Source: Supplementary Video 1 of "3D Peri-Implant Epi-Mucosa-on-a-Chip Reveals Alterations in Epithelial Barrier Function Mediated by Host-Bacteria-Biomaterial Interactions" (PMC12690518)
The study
The authors line a 160 µm wide channel in a type I collagen gel, inside a PDMS device, with human immortalized gingival keratinocytes (HIGKs). The channel can lie entirely in collagen or have one side against a titanium rod. They use it to study how implant surface, pressure, bacteria and titanium particles relate to epithelial barrier function.

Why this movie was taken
It is an example of the permeability assay. Fluorescent 40 kDa dextran (shown green; 12.5 µg/mL) is added to the perfusion medium and imaged live by confocal microscopy with a 10× objective. The cells themselves are not labelled. Two panels: a) No Metal, left; b) Metal, right. The label does not say whether the rod was untreated or acid-etched, nor what pressure was applied. No clock or scale bar is visible in the frames supplied; frame interval and duration are not given.

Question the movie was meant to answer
Where does the dextran go over time in each device, and how do the two panels compare?

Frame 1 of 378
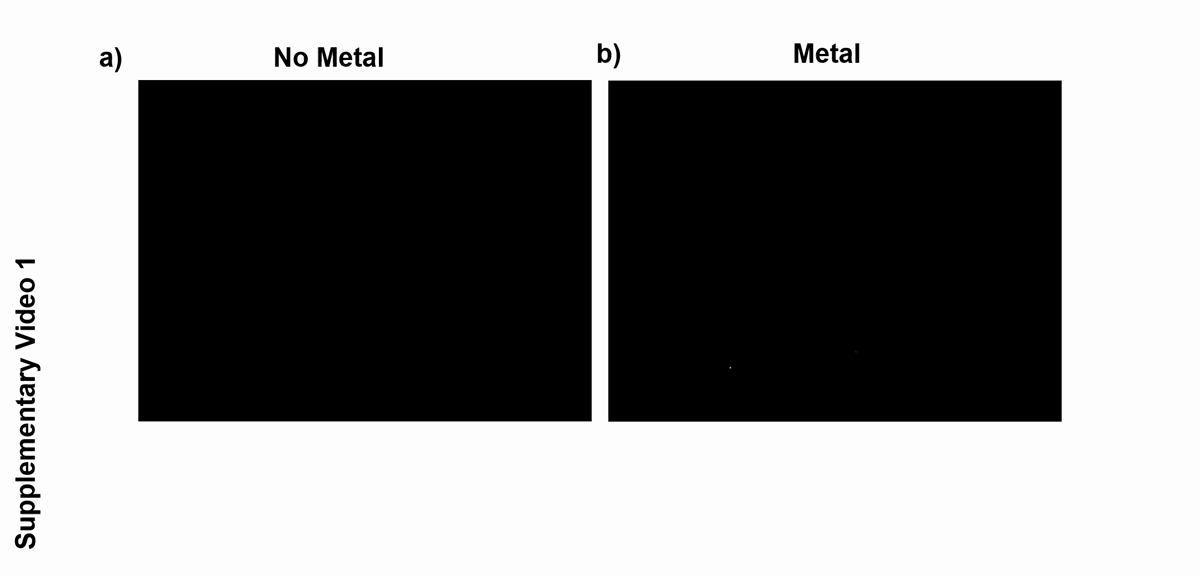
Gingival keratinocytes line a channel through type I collagen here, standing in for the epithelium that seals the gum around a dental implant. In oral epithelia generally, tight and adherens junctions, with desmosomes holding neighbours together, restrict what slips between cells, while hemidesmosomes and integrins anchor the sheet to matrix or, less securely, to titanium. In the No Metal device collagen surrounds the whole channel; in the Metal device one side meets a titanium rod, so the lining must also seal where gel, cells and metal meet. The 40 kDa dextran, a few nanometres in radius, should largely be held back by intact junctions, but would pass through gaps and then spread through the much wider pores of collagen. Signal outside the lumen will therefore report leakage, by diffusion or carried by pressure-driven flow.

Neither lumen yet holds detectable dextran: both fields are dark, so the tracer has probably not reached the imaged segment. The two pinpoint signals in the Metal device are too small and isolated to be a filled channel or a leak; they may be dextran aggregates or debris. Because the cells are unlabelled, this darkness says nothing about whether the lining is complete, and it gives a low baseline for both devices.

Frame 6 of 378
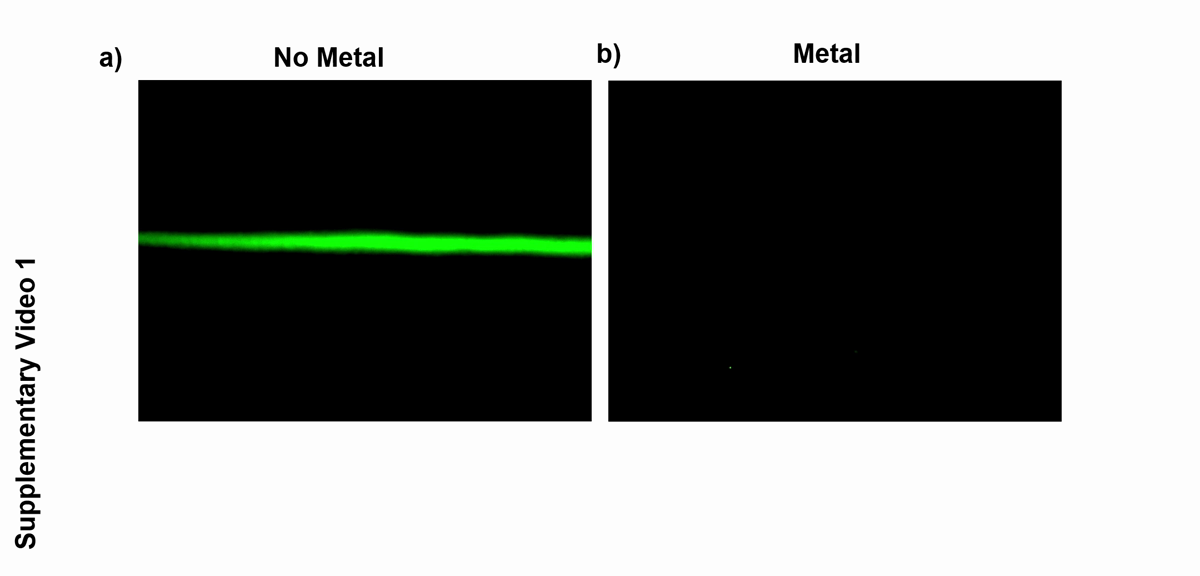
Perfusion has now carried dextran into the keratinocyte-lined channel of the No Metal device, where the tracer forms a continuous column across the field while the collagen on both sides stays dark. Dextran has spread far along the channel but hardly at all sideways, so flow down the lumen probably delivered it; diffusion alone would favour neither direction so strongly in open gel. The lining is probably holding most of the tracer back, although exposure may simply be too short for a slow leak to show. The soft rim along the column could be out-of-focus light from a rounded lumen or dextran between the cells, so it is not yet evidence of leakage. The column's fainter, thinner end may be less filled, or the channel may tilt out of the optical section there.

The Metal lumen still shows no dextran, so its dark collagen says nothing about its barrier. Its two specks have not moved, which suggests stuck particles.

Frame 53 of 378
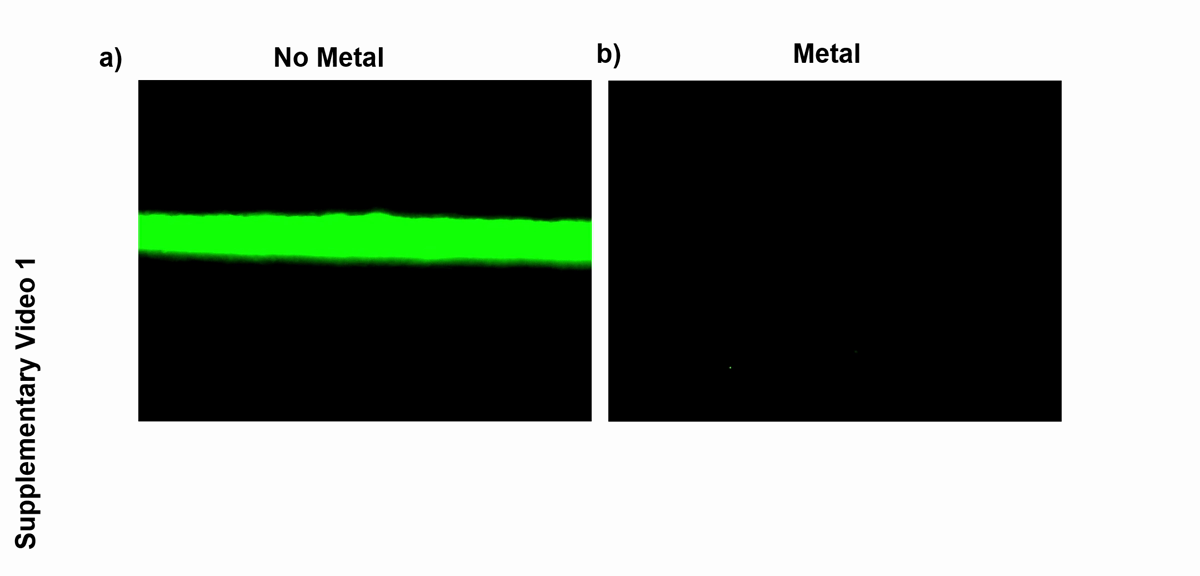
Dextran in the No Metal device now probably fills most of the keratinocyte-lined lumen. The tracer column has nearly tripled in width at mid-channel, about two-thirds of it toward one side, with the fastest step before the middle of the interval and much slower widening since. Perfusion probably brought in a narrow, off-centre stream, and continued flow with sideways diffusion then carried tracer toward the wall. The slowdown, and the fairly crisp, slightly scalloped edge on the side that advanced most, suggest that dextran has met the lining there; the small bulge could be an uneven wall or a shallow pocket between cells. The first column was therefore probably not the full lumen, so my earlier inference that the lining was holding tracer back was premature.

A leak into collagen should grade outward, and no such broad halo appears. Some leakage beneath the saturated signal, or slight distension of the channel, remains possible without a scale bar.

The Metal lumen still shows no dextran, so its barrier remains untested.

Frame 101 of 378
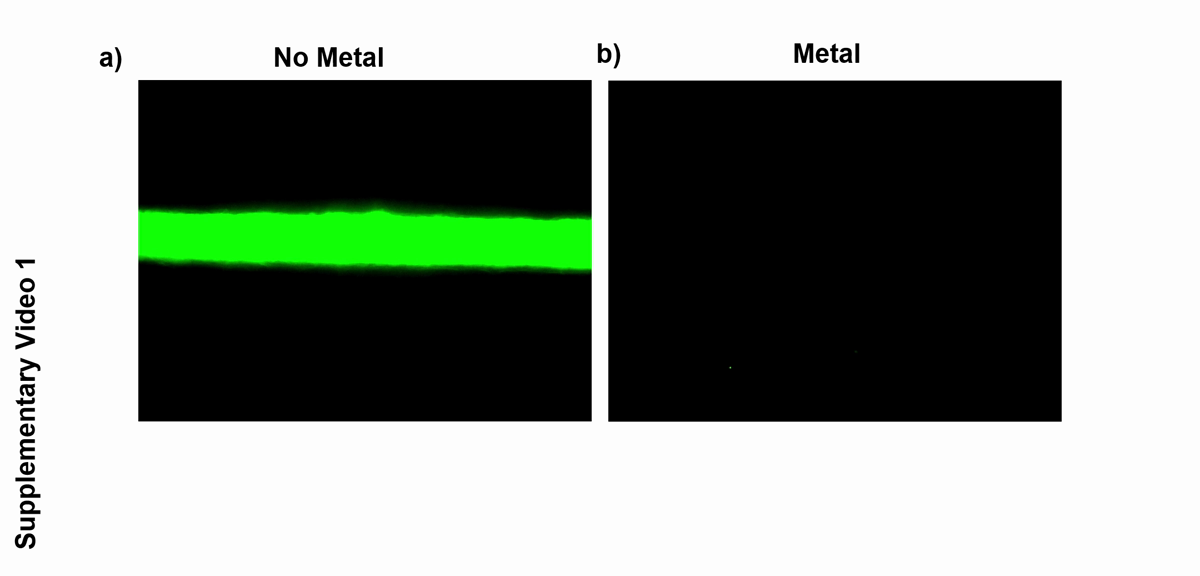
Dextran in the No Metal device may be starting to cross the keratinocyte lining. A faint, narrow haze now lies beyond the scalloped wall, most visible around the small bulge, and it built up gradually from early in the interval, roughly doubling in depth there. The scalloped contour has barely moved, so that wall has probably not been pushed outward. Tracer seeping between cells into the collagen would give this outward fade, and looser junctions at the bulge could favour it. However, rising dextran concentration in the lumen would also brighten out-of-focus light, so the haze is not yet proof of a leak.

On the opposite side the soft edge has crept outward steadily, making the column roughly a fifth wider. Either the lumen was still filling there, so my last note may have called it nearly full too early, or tracer is entering the wall. The collagen farther away remains dark.

The Metal lumen still holds no visible dextran, so the two barriers cannot be compared.

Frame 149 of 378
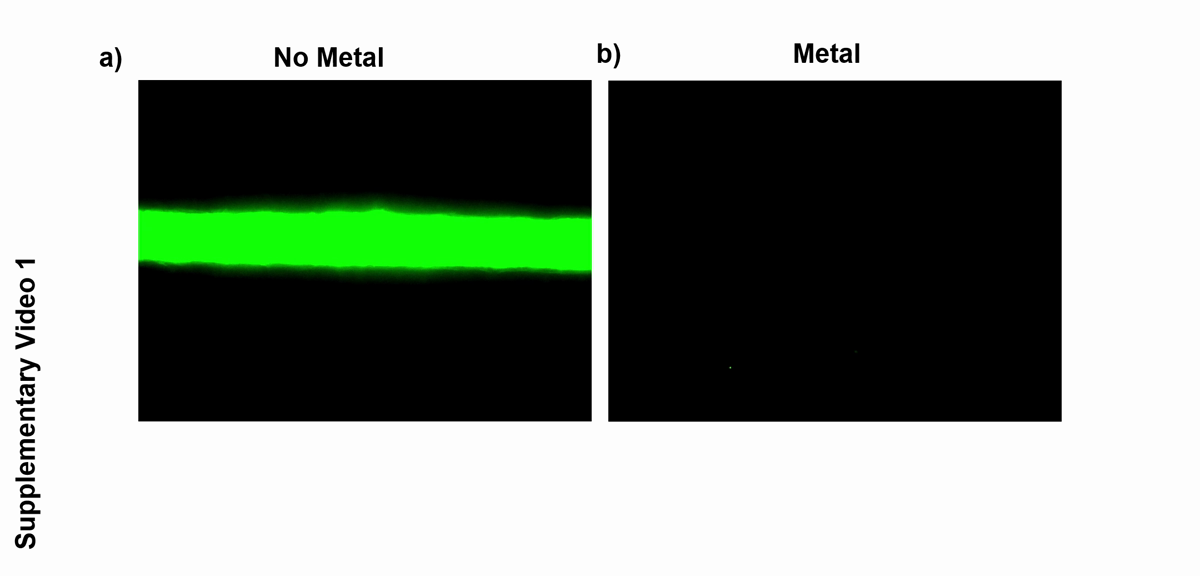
Dextran in the No Metal device is now probably seeping slowly through the keratinocyte lining into the collagen on both sides. The haze beyond the scalloped wall has spread from the bulge along much of its length and reaches slightly farther out. A similar haze has formed on the opposite side, outside an edge that has nearly stopped advancing, so that edge probably marks the other wall and the lumen is now full. Gradual, continuous growth without a jet or plume fits diffusion across many junctions better than one large tear, although the stronger haze around mid-channel hints that some stretches are leakier.

A nearly fixed saturated core with growing haze makes late lumen filling a weaker explanation than before, but rising out-of-focus light from a brighter lumen could still contribute. Most of the collagen remains dark, so any leak is small so far.

The Metal lumen still shows no dextran; without tracer inside, its dark collagen cannot be read as a tighter seal.

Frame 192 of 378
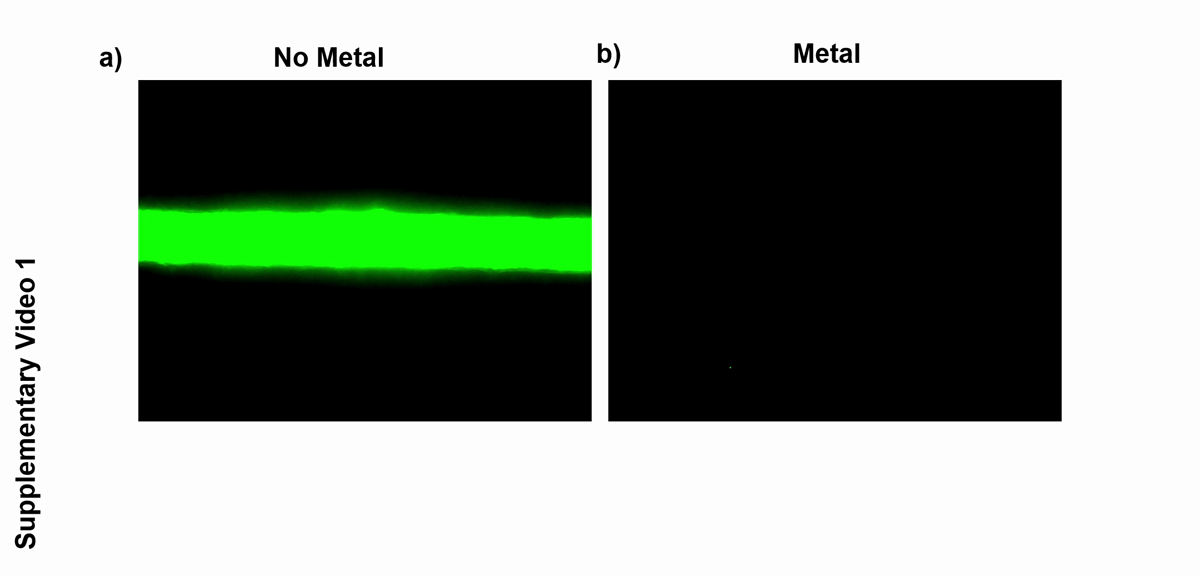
Dextran in the No Metal device probably continues to seep through the keratinocyte lining into the adjoining collagen. The haze on both sides has thickened slightly and gradually, while the saturated core and scalloped wall have stayed almost fixed, so the lumen is neither visibly filling nor widening much. No jet or plume has appeared, which still suits slow passage between many cells better than a sudden tear. Collagen itself should hinder 40 kDa dextran little, so the shallow haze suggests that the lining limits entry, though without a clock the leak rate cannot be judged.

The haze remains deepest around mid-channel on both sides. I earlier took this as a hint of leakier stretches, but brighter detection at the field centre could produce the same pattern. Out-of-focus light from a still-brightening lumen also remains possible, because saturation hides its concentration.

The Metal lumen still shows no dextran column, so its barrier remains untested.

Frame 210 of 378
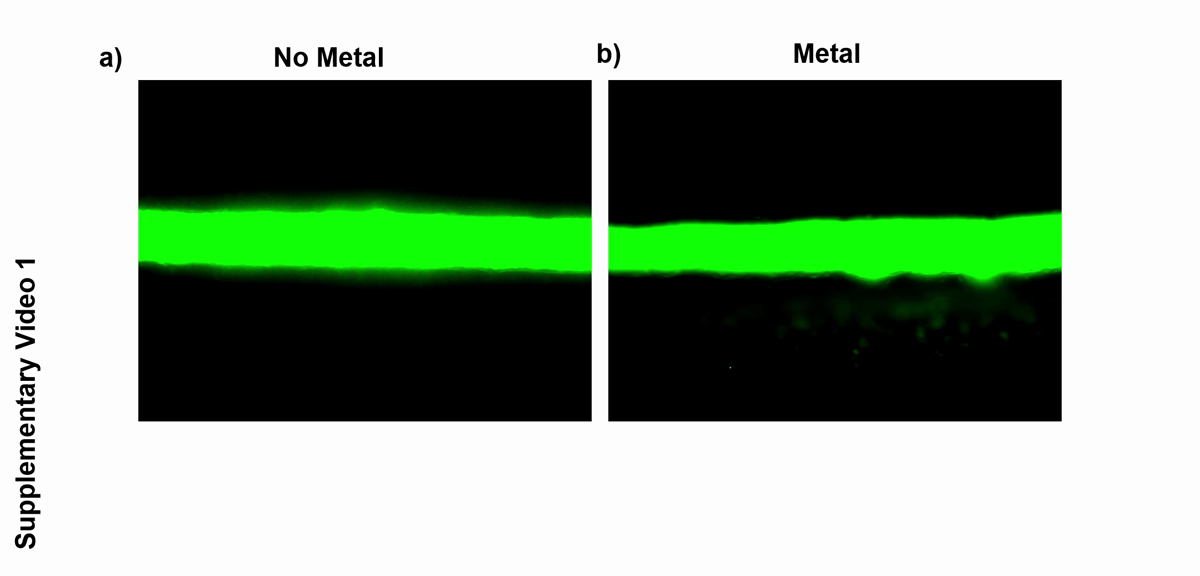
Dextran has now entered the Metal lumen, so its lining is being tested for the first time. Perfusion delivered a thin stream along the channel, which then widened three- to fourfold toward both sides, probably filling most of the lumen. On one side the edge bulges in two places, with faint, patchy signal beyond. The keratinocyte lining may have gaps there, letting tracer into the collagen or along a poorly sealed gel-metal boundary; looser attachment to titanium could contribute.

The patches appeared almost together with filling, and a darker strip separates much of this signal from the lumen. That fits poorly with simple outward diffusion; pressure-driven flow through out-of-plane paths, or light reflected from the rod, could explain it. The rod's side is not marked.

The No Metal haze is essentially unchanged. The late Metal start may reflect how the clips were edited, so frame numbers cannot compare arrival times or leak rates.

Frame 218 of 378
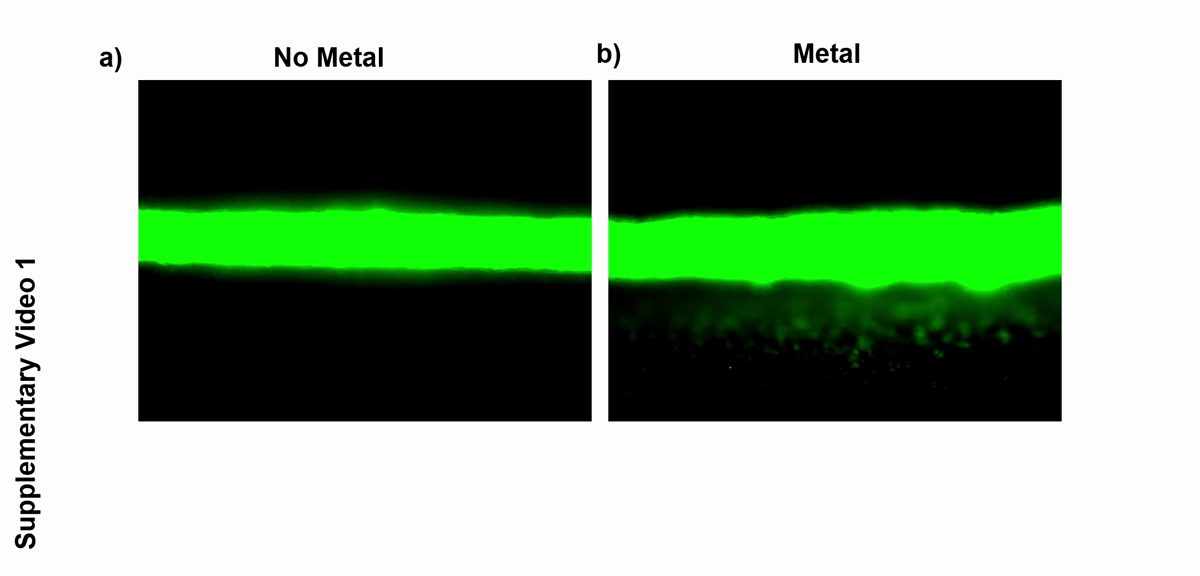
Dextran is still filling the Metal lumen, and signal outside it is growing on one side only. The column has widened by roughly a third, advancing on both sides, so my last note called it mostly full too early. A third small bulge has joined the two earlier ones, which probably mark recesses or gaps in the keratinocyte lining.

Beyond that side, the patches have brightened and now run along most of the channel, and haze fills the formerly dark strip. A leak between cells, or along an unsealed gel-metal boundary, would explain the one-sidedness. However, the existing patches brightened in place rather than moving outward, and they look blurred near the lumen but sharper farther away. That could be a curved, rough titanium surface scattering light from the brightening lumen, or tracer collecting in fixed pockets along it. Both may contribute, so this is not yet a measure of leakage.

The opposite wall shows only a thin fringe, and the No Metal haze is unchanged.

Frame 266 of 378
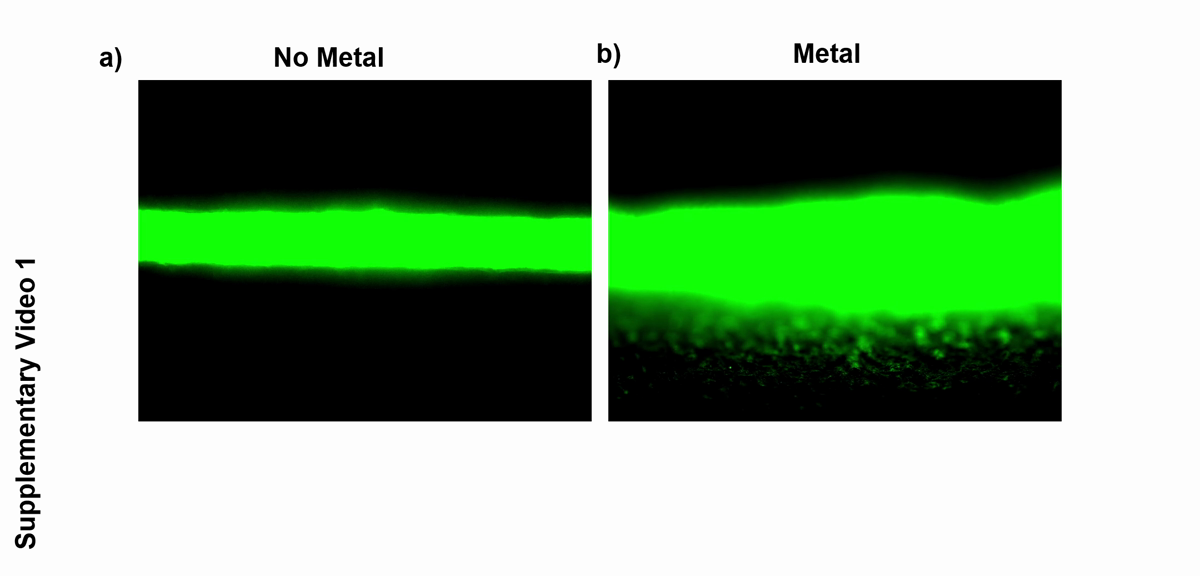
Dextran is now probably leaving the lumen of the Metal device, mainly toward the side with the patches. The saturated column has widened by roughly two-thirds at mid-channel and at one end, but by only about a third at the other end. It is about twice as wide as the No Metal column, so if the magnifications match and both channels were cast at 160 µm, filling alone no longer explains it. Poorly joined keratinocytes or a leaky gel-metal boundary could let tracer through, although saturation would exaggerate the spread and a wider lumen remains possible.

The three bulges and the haze-filled strip have been absorbed into the column, so my reading of the bulges as recesses or gaps in the lining is weaker. Farther out, patches brighten in place and finer specks appear, which still fits tracer or scattered light revealing a fixed, rough surface, probably titanium.

The opposite edge advanced early and then slowed while its fringe kept thickening, resembling the slow seepage proposed for the No Metal lining. The No Metal haze itself is unchanged.

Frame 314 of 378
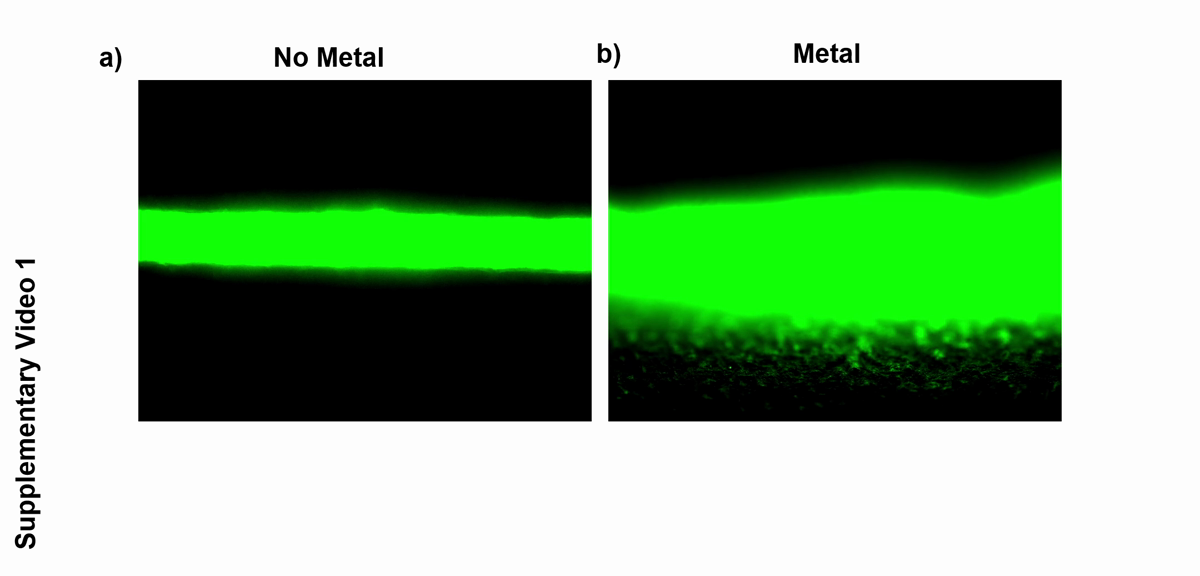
Dextran in the Metal device is probably still crossing the keratinocyte lining, most convincingly on the side away from the patches. The haze there has deepened by about a quarter to a third, gradually and along the whole edge, and its faint outer limit moved nearly twice as far as the saturated core, which kept its contour. An outward-fading front without a jet suits diffusion between many cells into collagen, though a brightening lumen would also add out-of-focus light and could push the visible limit outward in the same way.

On the patchy side, the saturated edge crept outward and the fixed specks brightened in place. If this is the rod, solid titanium cannot take up dextran, so tracer could only spread along the surface or gel-metal boundary, or scattered light could mimic it. My last note was therefore too confident in placing the main leak there.

The No Metal panel is unchanged, and its growth stopped just before tracer appeared in the Metal lumen. The clips probably play in sequence, so this stillness, like Metal's earlier darkness, may be a held frame rather than a stable barrier.

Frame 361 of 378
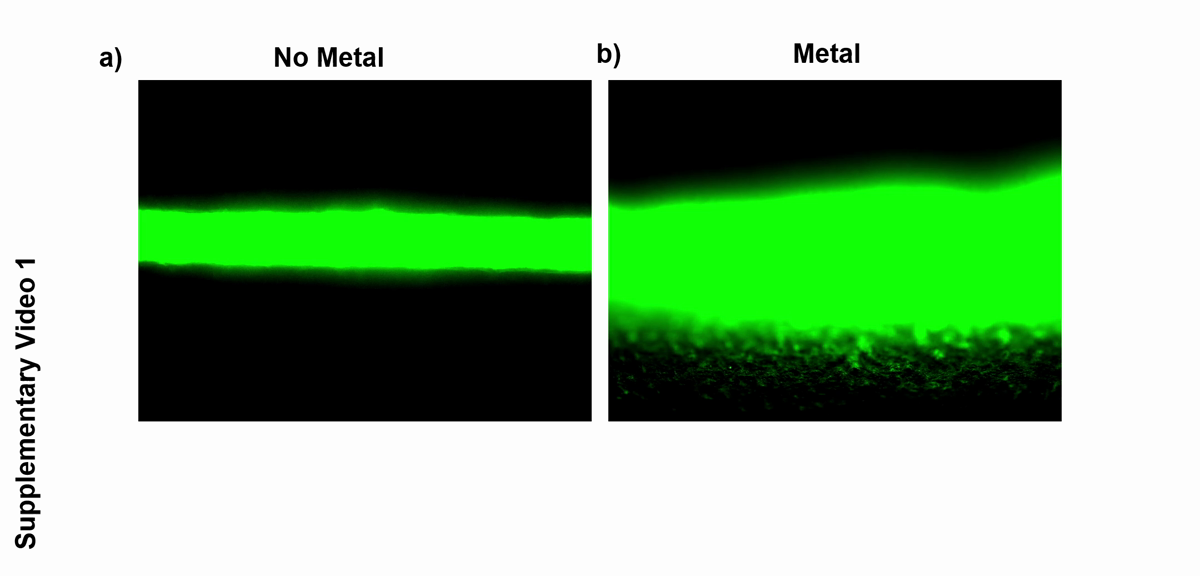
Dextran probably continues to seep through the keratinocyte lining of the Metal device, but its front now advances more slowly. On the side away from the patches, the haze has extended farther along the whole edge, about twice as far as the saturated core has moved. That broadening gradient fits tracer diffusing into collagen, where spread naturally slows with distance. A lumen that is still brightening could also widen the visible fringe, and saturation hides whether its concentration has levelled off. The haze stays smooth, without a jet, so no new large gap in the lining is evident.

On the patchy side, the saturated edge has crept outward a little, while the specks hold their positions and keep brightening, though proportionally less than before. This still fits a fixed, rough surface, probably titanium, rather than a front travelling through gel.

The Metal gel-side haze is now deeper than the No Metal haze, suggesting greater leakage, but unknown timing and exposure prevent a firm comparison. The No Metal panel remains unchanged.

